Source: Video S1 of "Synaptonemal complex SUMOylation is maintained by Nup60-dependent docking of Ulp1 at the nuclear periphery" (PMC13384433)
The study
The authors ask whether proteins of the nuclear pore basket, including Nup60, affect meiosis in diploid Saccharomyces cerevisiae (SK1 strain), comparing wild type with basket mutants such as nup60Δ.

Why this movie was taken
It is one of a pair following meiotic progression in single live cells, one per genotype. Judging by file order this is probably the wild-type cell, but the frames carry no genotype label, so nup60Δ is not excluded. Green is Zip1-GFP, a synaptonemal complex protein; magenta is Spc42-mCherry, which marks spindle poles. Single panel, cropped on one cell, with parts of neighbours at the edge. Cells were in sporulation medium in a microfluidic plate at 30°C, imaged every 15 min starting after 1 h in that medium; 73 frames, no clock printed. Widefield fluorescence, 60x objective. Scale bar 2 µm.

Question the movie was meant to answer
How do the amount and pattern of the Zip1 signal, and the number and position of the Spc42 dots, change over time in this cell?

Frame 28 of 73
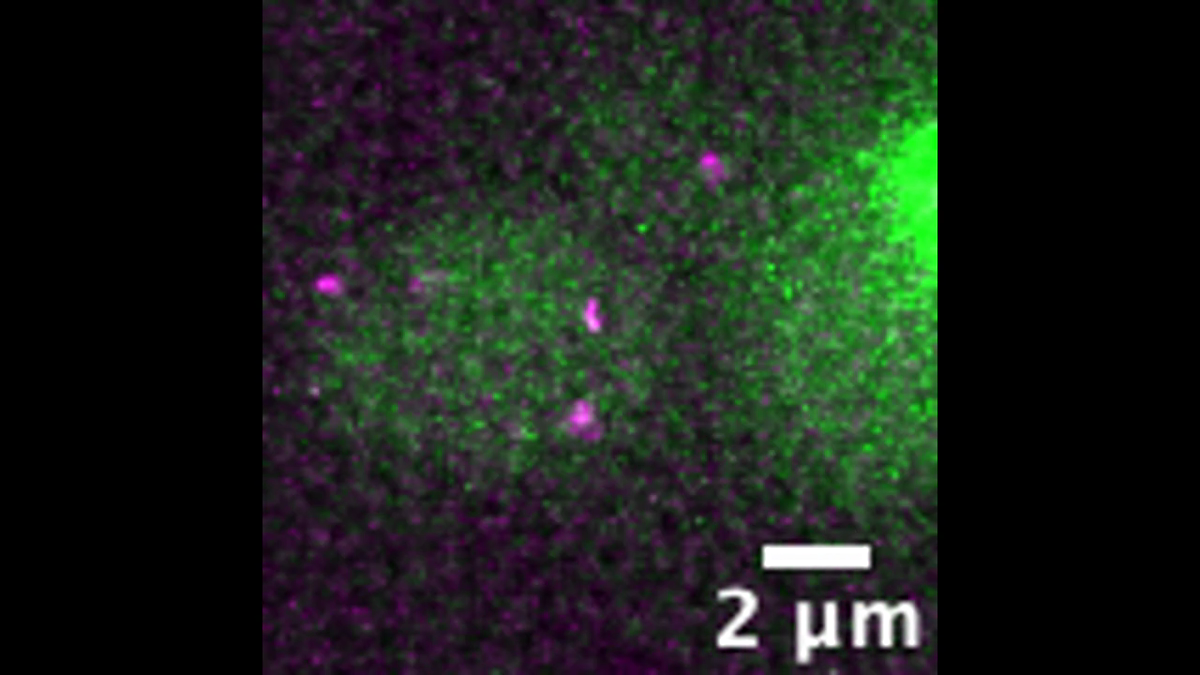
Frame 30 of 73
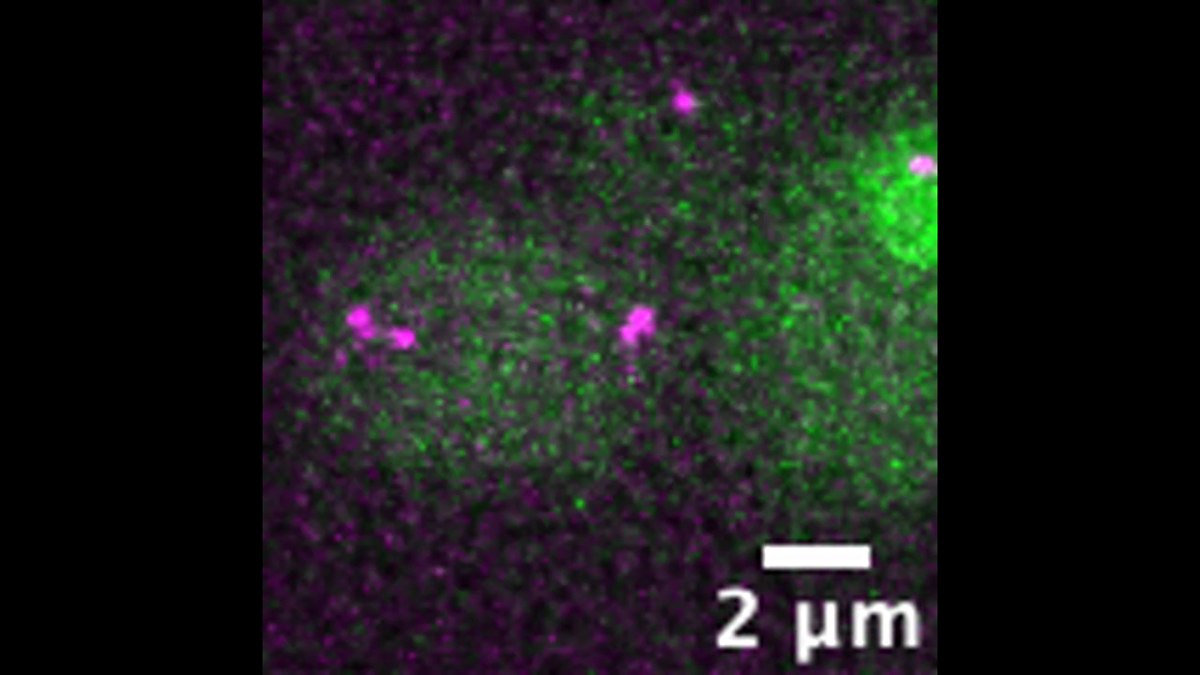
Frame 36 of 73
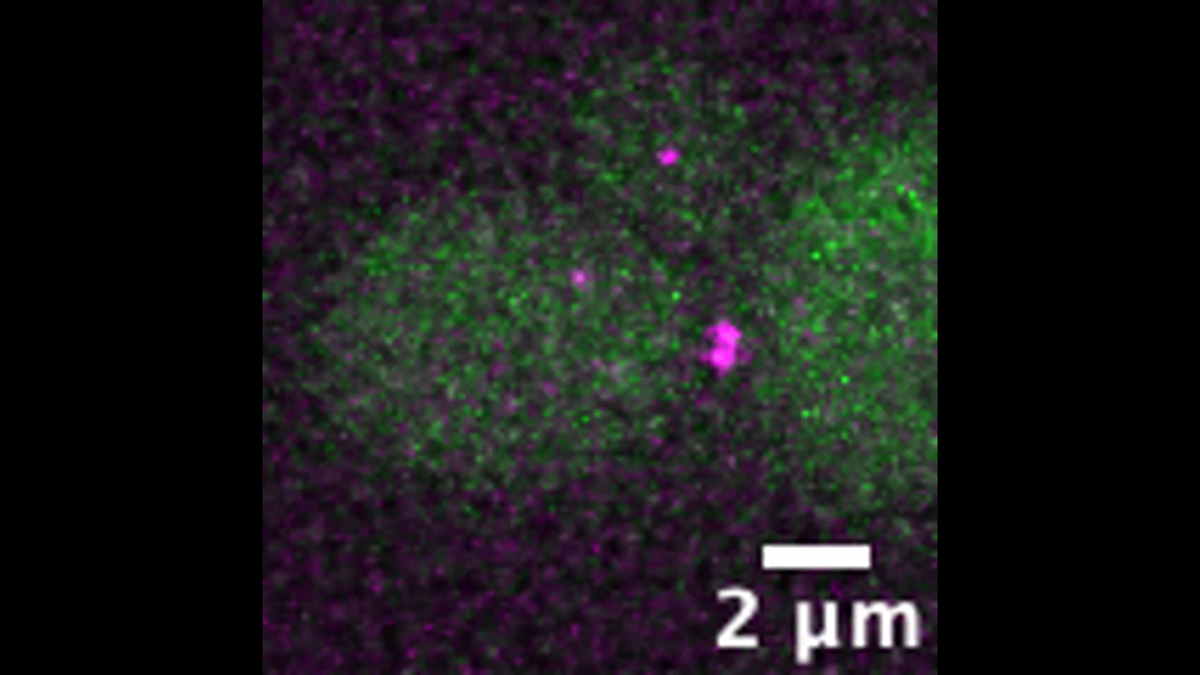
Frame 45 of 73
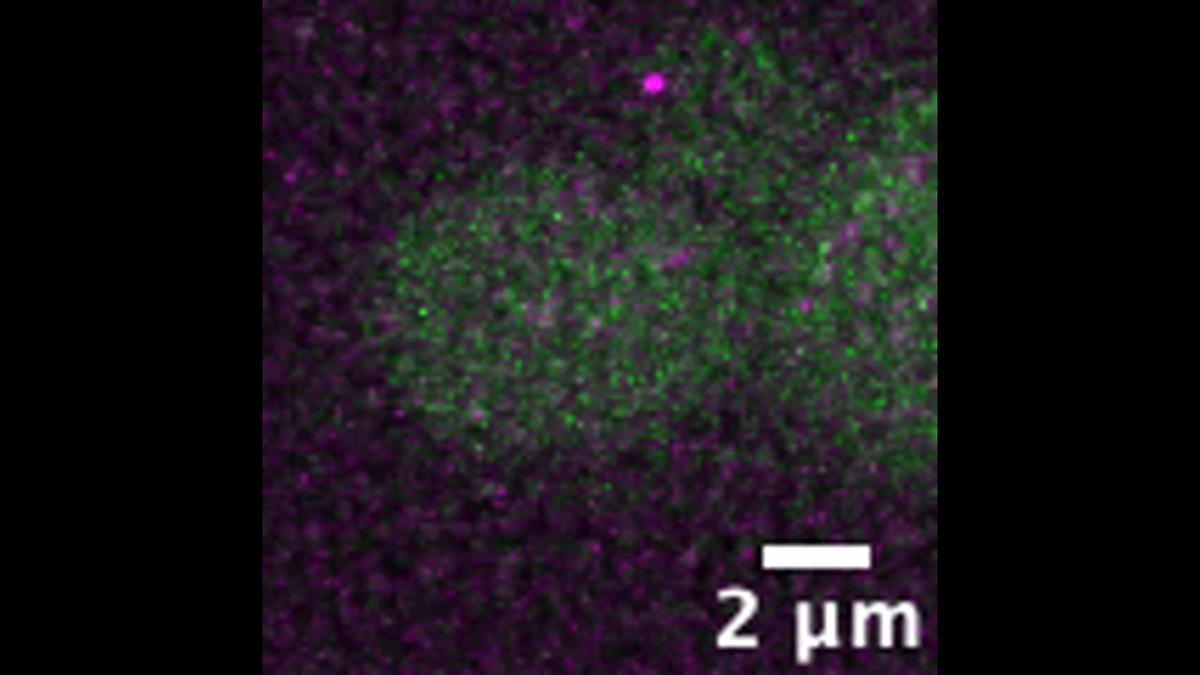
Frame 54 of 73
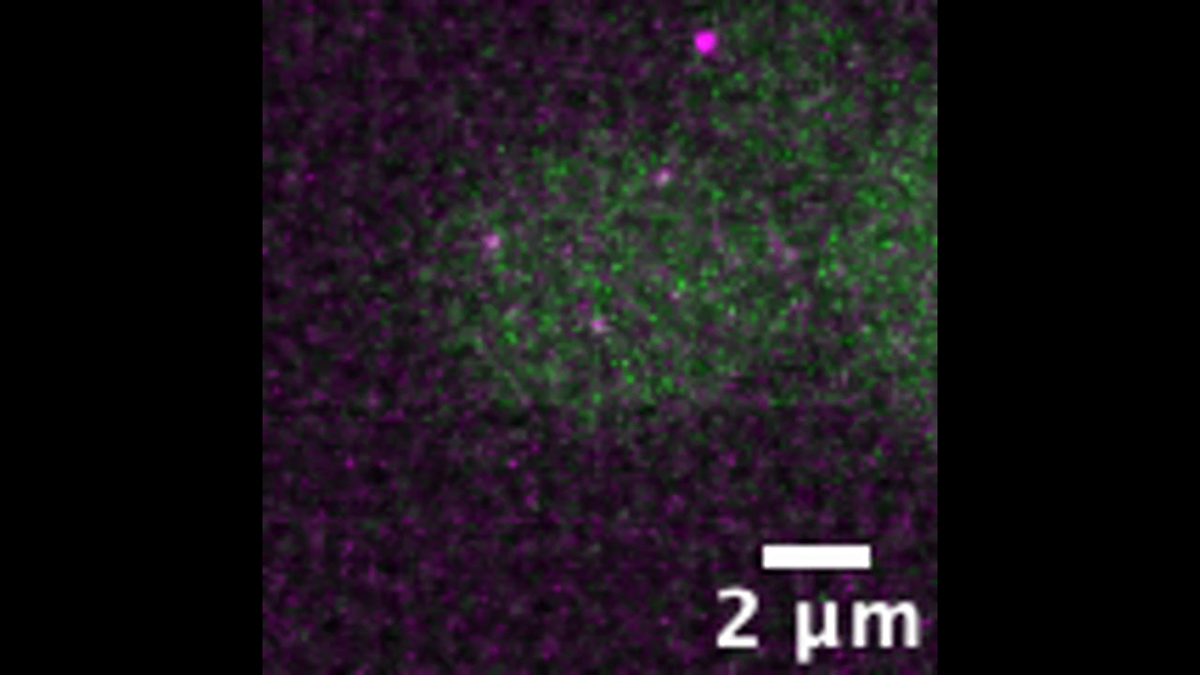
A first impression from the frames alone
Strong Spc42 foci disappear within one interval after meiosis II, while a non-meiotic pole beside them stays bright. Seen: four strong foci are present in frame 30. Frame 31 shows none of comparable strength, only faint specks, and weak dots come and go afterwards. In frame 31 the third cell's pole and the edge neighbour's pole are still sharp. The neighbour's own foci also fade after its divisions (frames 38-46), while the third cell's pole stays bright to the end. Known: Spc42 is a core component of the spindle pole body, and meiosis II poles carry a modified outer plaque that nucleates prospore membranes. Inference: there may be a stage-linked loss, shedding or remodelling of core Spc42 at closure of the prospore membranes, rather than bleaching. A drop within 15 min would be fast for dilution. The main alternative is that the four nuclei moved out of the focal plane together.

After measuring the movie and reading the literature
Spindle pole protein dims sharply after meiosis ends
In both of the two yeast cells that could be measured, the spots marking the spindle poles brightened during the second meiotic division and then lost most of their signal within about 15 to 60 minutes, though a shift in depth could not be ruled out as the cause.

Two needed tests are missing. A depth control on the single prophase pole failed and could not be rerun, and no z-stack or membrane marker exists. Joint focus loss is therefore not excluded, and any link to prospore membrane closure is untested.

Spc42 builds the core layer of the yeast spindle pole body. It is known to rise in cells with four poles, and plaque proteins are known to leave in late anaphase II. Does core Spc42 also fall then?

In 2 of 2 measurable cells, pole signal falls after meiosis II. In the main cell, fits that allow for display clipping give four-pole sums of about 65 and 62 in frames 29-30 and 14 in frame 31, with no broken or repeated frame. In the companion movie the sum falls from about 81 to 9 over frames 36-41, so 'within one interval' holds for one cell of two. 'Disappear' is too strong for the main cell: its best residual spots exceed noise and four faint spots are seen late. In the companion, residual spots are barely above noise.

The control needs correcting. The third cell's pole is steady in frames 30-33, which argues against a field-wide fault or bleaching at the drop. But it nearly vanishes in frames 34, 35, 37 and 39 and then recovers, so depth or motion can hide a pole here.

A biological fall is still favoured: it is stage-matched in both cells, all four poles dim together, and by the fits no main-cell spot returns to the frame 29 level in 43 frames.

Other measurements go against a stronger reading. Some pre-drop poles are as weak as late ones (main frames 27-28, companion frame 29), and one aperture value (45, frame 37) approaches anaphase I poles. So net loss below the meiosis I level, rather than return from a meiosis II gain, is uncertain. Diffuse red peaks at meiosis II and then falls in both cells, but stays up for one frame after the foci go and climbs late with green. Destruction and brief release cannot be told apart.

The source paper pictures the loss without comment: the 9 h wild-type panel of Figure 1D (frame 33) has no bright foci. In the text read, Spc42 only times divisions.

Judgement: real stage-linked dimming about 0.55, return from a meiosis II gain about 0.15, joint depth loss about 0.25. It is a probable new member of a known class, removal of pole proteins at meiosis exit. Summed z-stacks would settle it.

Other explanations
1. Depth or focus loss of all four poles together (about 0.25). For: the third cell's pole nearly vanishes and returns in frames 34-40 while edge-neighbour poles stay bright, so single cells or poles can leave depth; poles move inward as they dim. Against: same stage in 2 of 2 cells, control steady in frames 30-33, no return to the frame 29 level in 10.5 h.
2. Return from a temporary meiosis II gain, with no loss of the original core (about 0.15; also a stage-linked fall, but not net core loss). For: poles and diffuse red both rise at meiosis II, and late poles (about 3-8) overlap the weakest pre-drop poles (4-9). Against: most anaphase I poles in the main cell are 12-14 (frames 24-26).
3. Optical or chemical dimming by spore maturation (about 0.04). Against: it starts at meiosis II exit, probably before spore walls; not directly tested.
4. Bleaching (about 0.01). Against: same-field pole is about 17.5 in frames 72-73.

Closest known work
Nearest: PMC5266553 (opened, passages): total Spc42-tdTomato is greatly increased in cells with four foci. Same: the meiosis II rise. Differs, and left as new: the later fall, seen here in 2 cells; the passages read stop at four foci.
PMC8844990 (opened, passages): Spc72 leaves poles in late anaphase I; meiotic plaque proteins disappear at late anaphase II when membranes enclose each nucleus (citing Knop and Strasser 2000). Same: stage-linked removal of pole proteins at about this time. Differs: not core Spc42.
PMC10577557 (opened, passages): meiosis exit via APC/C-Ama1 with Cnm67 as pole marker; no core loss in those passages.
PMC10890087 (opened, passages): review; poles expand in meiosis II; no Spc42 fall in those passages.
PMC9754704 (opened, passages): Spc42-mCherry as timer; its videos are 8 um maximum projections; no fall mentioned in passages.
PMC6711709 (opened) and PMC6776394 (opened): nothing on this in passages. PMC3213374 was not available.

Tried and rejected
Prophase depth control failed (script locked on to scale-bar lettering); values discarded, not rerun for lack of calls. By eye the pole is visible in every supplied prophase frame and in the sampled prophase frames of movie 5; this is not a measurement. Fixed-aperture sums saturate and compress the range; replaced by clipped-Gaussian fits, but their less favourable values are reported. Cell outlines were hand-placed and spots are not linked as tracks. Green bleed-through is unlikely for the meiosis II red peak, since green falls while red rises, but cannot be excluded for the late red rise, when green rises too. Haze from bright poles could also feed the diffuse peak. Ten literature searches returned no paper on post-meiotic Spc42 loss; they cover titles and abstracts only, so absence is weak evidence.

